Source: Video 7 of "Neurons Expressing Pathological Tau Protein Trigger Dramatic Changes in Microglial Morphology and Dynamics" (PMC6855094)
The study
The authors use a transgenic zebrafish model of tauopathy, in which some neurons (mosaic expression) make the human mutant Tau protein hTau P301L, and image microglia, the resident macrophages of the brain, in living fish to study their shape, movement and interactions with neurons.

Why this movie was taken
It is a close-up of one microglial cell in the optic tectum of a living 7-day-old Tg(ApoE-eGFP; HuC-hTauP301L:DsRed) fish, anaesthetised and held in agarose. Green is eGFP from the microglia marker line; red is DsRed, marking hTau P301L-expressing neurons and material from them. Single panel, dorsal view, merged channels. The caption gives a 21 min recording with 30 s between frames, but this file has only 8 frames, so the real interval here is unsure. No clock or scale bar is visible in the frames checked.

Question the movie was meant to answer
How does a microglial cell interact with hTau P301L-expressing neurons, and what happens to the red signal over time?

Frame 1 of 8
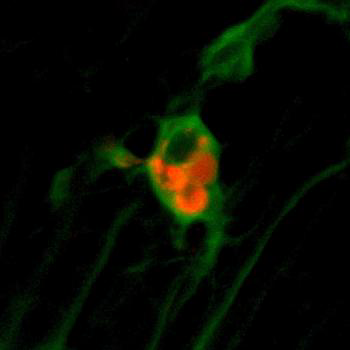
Microglia are the brain's resident macrophages. They probe nearby neurons with motile processes, engulf dying cells and debris into phagosomes, and degrade this cargo as the phagosomes fuse with acidic lysosomes. Here some tectal neurons make hTau P301L and carry DsRed, so DsRed inside an eGFP-labelled microglia reports material of neuronal origin. DsRed resists acid and proteases fairly well, so it can outlast other cargo, and its signal does not measure Tau itself. The movie asks how the cell gathers and handles this material.

This microglia has already eaten. Its swollen body holds several rounded DsRed-filled compartments enclosed by eGFP-positive cytoplasm, most likely phagosomes or phagolysosomes. They differ in brightness and texture, one having a bright rim around a dimmer centre, which may mean separate meals or different stages of digestion. The large oval space nearly free of both markers could be a vacuole with unlabelled contents or possibly the nucleus.

To one side, a branch joined to the body by a narrow neck also contains DsRed, perhaps cargo being drawn in, though one frame cannot show direction. Other processes curve around unlabelled spaces, possibly neighbouring cells. No intact DsRed neuron is evident here. The long, faint eGFP fibres are probably radial glia.

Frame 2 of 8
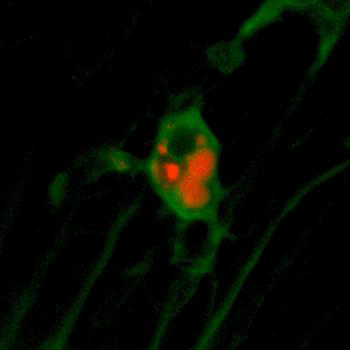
The microglia is rearranging its cargo while its body stays in place and its branches remodel, and much less DsRed is now in view. The bright DsRed area has fallen by over a third, and the cluster nearest the side branch has lost about half of its own. Digestion, or cargo moving out of the focal plane, could cause this. The two largest compartments press together with little eGFP between them, which could precede fusion, though they still read as two lobes. Beside them, one compartment shows a compact DsRed core in a dimmer halo, perhaps condensed cargo inside a larger phagosome. Motor transport along microtubules probably drives the shuffling. The earlier bright rim around a dim centre is gone, so it may have reflected the depth of the optical slice rather than a stage of digestion.

The side branch keeps small DsRed spots, but its neck has lost the signal, consistent with cargo entering the body or leaving focus. Below the body, processes now nearly encircle an unlabelled space, as if surrounding a neighbouring cell; engulfment is not established. The distant swollen branch has compacted into a bulb, losing its faint link to the body, and another arm has appeared near its far end.

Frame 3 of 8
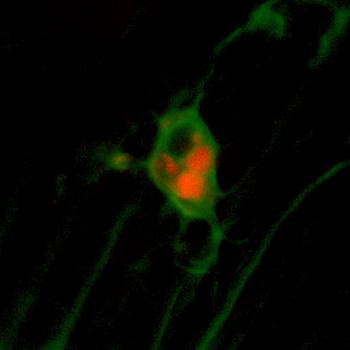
The microglia keeps handling its meals as separate compartments while reshaping its branches. The two large phagosomes still touch, but the lower one has moved toward the cell centre and is now clearly brighter than its neighbour. Open fusion would let soluble DsRed mix and even out, so their contents have probably stayed apart. The compact core in the haloed compartment is now a dimmer, elongated streak; the cargo may have rotated, broken up or left the focal plane, so this does not show digestion.

A thin eGFP process again joins the top of the body to the distant arm, where the bulb is no longer visible. A fainter link lay here when filming began, so the bulb may have stretched into this process, either end may have extended by actin-driven growth, or an existing link may have returned to focus. The DsRed-bearing side branch is more compact on its thin neck, but its cargo has not visibly entered the body.

The eGFP-poor oval persists. Because free eGFP usually enters nuclei, a vacuole now seems likelier than a nucleus.

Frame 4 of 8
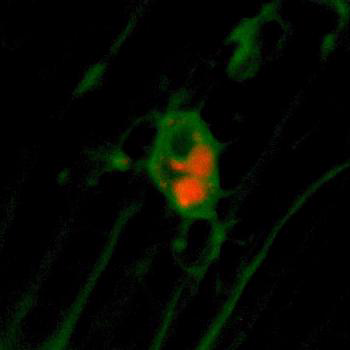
The microglia is still sorting its phagosomes, and the two largest have come apart instead of merging. The lower one has shifted away from the upper, and eGFP-positive cytoplasm now shows between them along part of their border. This weakens the idea that their contact was leading to fusion. The upper phagosome now meets the DsRed streak, which has swung sideways and brightened at its core. The dim halo around the streak has lost most of its DsRed, yet its place stays poor in eGFP, so the compartment probably persists while its contents have been degraded, moved or lost from focus. A narrow DsRed bridge to the upper phagosome could mean docking or exchange of contents, but overlap in depth would look the same.

The branches are turning over faster than the body. The thin link to the distant arm has gone, and that arm now ends in a broad, swollen tip. A fine process arching between the body and the side branch, faint in earlier frames, is now distinct along the border of an unlabelled space; it may have thickened or come into focus. The branch's DsRed is down to a small spot on its body-facing side, compatible with inward transport, though none is seen crossing the neck.

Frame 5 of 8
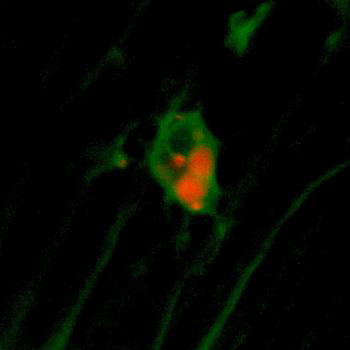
The microglia is still shuffling separate phagosomes, and their contacts prove reversible. The DsRed streak has left the upper phagosome and rounded into a compact spot with a dim halo, so the narrow bridge seen earlier was a brief contact or overlap in depth, not lasting fusion. The two largest phagosomes touch again but stay distinct in outline and brightness. Brief docking could still pass small amounts between them, which this movie cannot resolve.

The small bright knob on the lower phagosome has moved around its edge and now protrudes near the cell margin. The phagosome may have rotated with a dense lump of cargo inside, or a small vesicle may be docked to it or budding off; nothing has been expelled.

The arching process and the short side spikes have faded, and the ring below the body looks incomplete, through retraction or loss of focus. The incomplete ring gives no support to engulfment there. The side branch keeps its DsRed spot, so that cargo has not been delivered.

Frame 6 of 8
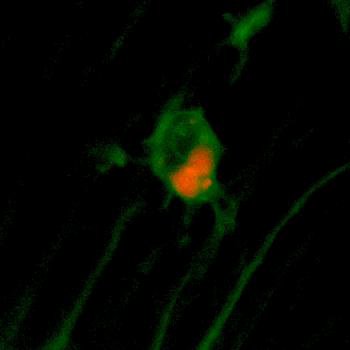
The microglia's two largest phagosomes are now in their closest contact yet. Their DsRed is nearly even across a broad junction, so fusion or content exchange is possible again, though the outline still has a notch between two lobes and earlier contacts came apart. The compact spot has vanished as the lower phagosome spread toward its place. An eGFP-poor pocket without DsRed remains where its compartment lay, so the cargo may have been absorbed or degraded. The smaller DsRed spots elsewhere in the body also faded, however, so a change in focal depth is just as likely. The knob has moved further around the lower phagosome and now sits partly apart, which favours a separate vesicle over a lump of cargo inside.

The body has been shortening over the last few frames and is now roughly a sixth shorter than at the start, its lower end drawing toward the oval space, through rounding up or through tilting out of focus. The side branch has lost its DsRed spot, and a faint eGFP strand spans the gap to the body, but no cargo is seen crossing it. Short processes have regrown from the body, the arm below has broadened and forked, and the distant arm has put out a thin tail toward the body. The oval space now shows faint eGFP, leaving vacuole versus nucleus open.

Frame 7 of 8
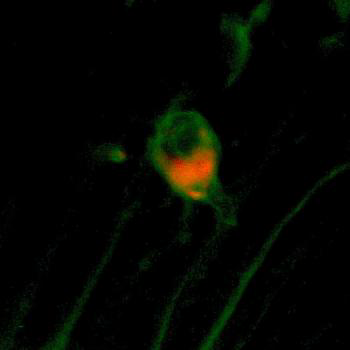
The microglia's two large phagosomes now look like one broad, DsRed-filled compartment cupped against the oval space. The notch between the lobes is largely gone and the DsRed is nearly continuous, which makes fusion or wide content exchange more likely than before, though overlap in depth could hide a remaining membrane. A dimmer DsRed patch with little eGFP has appeared beside the mass, about where the haloed compartment used to be. That compartment may therefore have persisted out of focus instead of being absorbed or emptied. The oval space has kept its rounded form and seems to indent the cargo, as a nucleus or a turgid vacuole would.

The knob has travelled to the cell's lower margin and flattened there, still separated from the main cargo by an eGFP-positive gap. This supports a distinct vesicle; no release is visible.

DsRed has reappeared at the body-facing tip of the side branch and in the small spot beside the oval, while the eGFP strand has gone. Separate sites fading and returning together point to a focus change, not delivery or digestion. The distant arm has thickened and curved, and the short spikes have withdrawn or left focus. The bright DsRed area is about half that of the first frame but no smaller than in the last one.

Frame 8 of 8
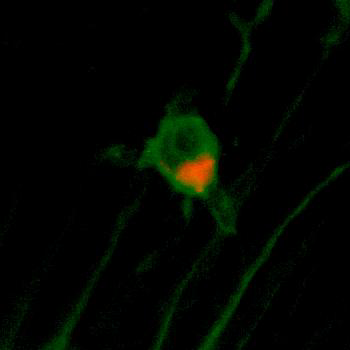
The microglia ends the movie with its visible cargo in one compact DsRed-filled mass. The two lobes can no longer be told apart, and the DsRed is bright and even across them, as fusion would produce. The bright DsRed area has dropped by about a third since the last frame, however, without the mass growing clearly brighter. Compaction of all the cargo should have concentrated it, so some DsRed has probably left the focal plane or been degraded, and one lobe may be partly hidden. The small spot beside the oval and the side branch's DsRed have vanished together again, which favours a focus change. The knob now joins the mass as a small nub, so that vesicle may have docked or begun to merge. The dim patch has gone and a thin DsRed streak lines the opposite cell edge.

The oval region now holds moderate eGFP around a darker round centre, which is still about as poor in eGFP as the oval was at first. A nucleus with a large nucleolus or a vacuole seen beside a nucleus would both fit, so my earlier lean toward a vacuole stays open.

The body has pushed a blunt protrusion toward the side branch, but no transfer is seen. The distant arm has thinned, forked and reached further toward the body, while the lower branch has broadened. Over the movie, the cell rearranged neuron-derived material and lost about two thirds of its visible DsRed, without new uptake and without proof of digestion.

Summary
Microglia engulf neuronal material into phagosomes, then sort, fuse and degrade these compartments, while motile processes sample the surrounding tissue. This cell already carries several DsRed-filled compartments at the start. If the 8 frames span the captioned 21 min evenly, they lie about 3 min apart, so these times are estimates. In frames 1–3 (about 0–6 min) the compartments shift and stay distinct, and the bright DsRed area nearly halves. In frames 4–5 (about 9–12 min) the two largest separate and touch again, a smaller one briefly meets the upper, and the haloed compartment loses most of its DsRed. In frames 6–8 (about 15–21 min) the large pair broadens its contact and becomes one compact mass, possibly by fusion, while the smaller DsRed spots fade, return and fade together. The body holds its position but shortens by about a quarter, yet its branches extend, fork and retract within a frame or two. Phagosome handling and process movement therefore continue together in this heavily loaded cell.

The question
The movie answers it partly. DsRed inside eGFP-bounded compartments (frames 1–8) indicates that this microglia took up material from hTau P301L-expressing neurons, but that happened before recording. No intact DsRed neuron is evident outside it, so contact and engulfment are not shown. The bright DsRed area falls to about 30% of its starting value, mostly in the first and last intervals, while eGFP in the body drops far less. The authors' caption reads the movie as three engulfed neurons, two of them completely digested. Three large DsRed bodies becoming one mass fits that reading, and equally fits fusion plus loss from focus. Bleaching alone is unlikely, because the remaining mass stays bright. Focus does matter: separate spots vanish in frame 6, return in frame 7 and vanish in frame 8. The related protein mRFP resists lysosomal proteases better than GFP [PMC9385206], so loss of DsRed need not track other cargo or Tau. The side branch's DsRed comes and goes without visible transfer.

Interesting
1. The large phagosomes touch, part and later appear to merge (frames 3–8). Contact alone may not be enough, and fusion may await maturation. Zebrafish microglial phagosomes are known to fuse with a single compartment, the gastrosome [PMC13250125]; this mass could be related. The final mass is smaller than the pair without being clearly brighter, so one lobe may instead have been lost from view. Confidence is low to moderate for fusion and low for identity. Fast volumetric imaging with a phagosome-membrane reporter, plus photoconverted cargo, would test both.

2. The haloed compartment loses DsRed while its place stays poor in eGFP (frames 2–6), as if its contents were degraded inside a lasting vacuole. Dim DsRed there in frame 7 argues for a focus change instead. Confidence is low. Summed 3D DsRed per compartment, with and without blocking acidification, would decide.

3. DsRed persists in a side branch almost cut off from the body (frames 1–5, 7). Zebrafish microglia can form phagosomes at branch tips and then carry them to the body [PMC9674339], so this may be cargo awaiting delivery, or it may be a neighbouring cell's process. Confidence is low. Membrane-labelling single microglia and tracking cargo in 3D, with and without microtubule disruption, would test this.

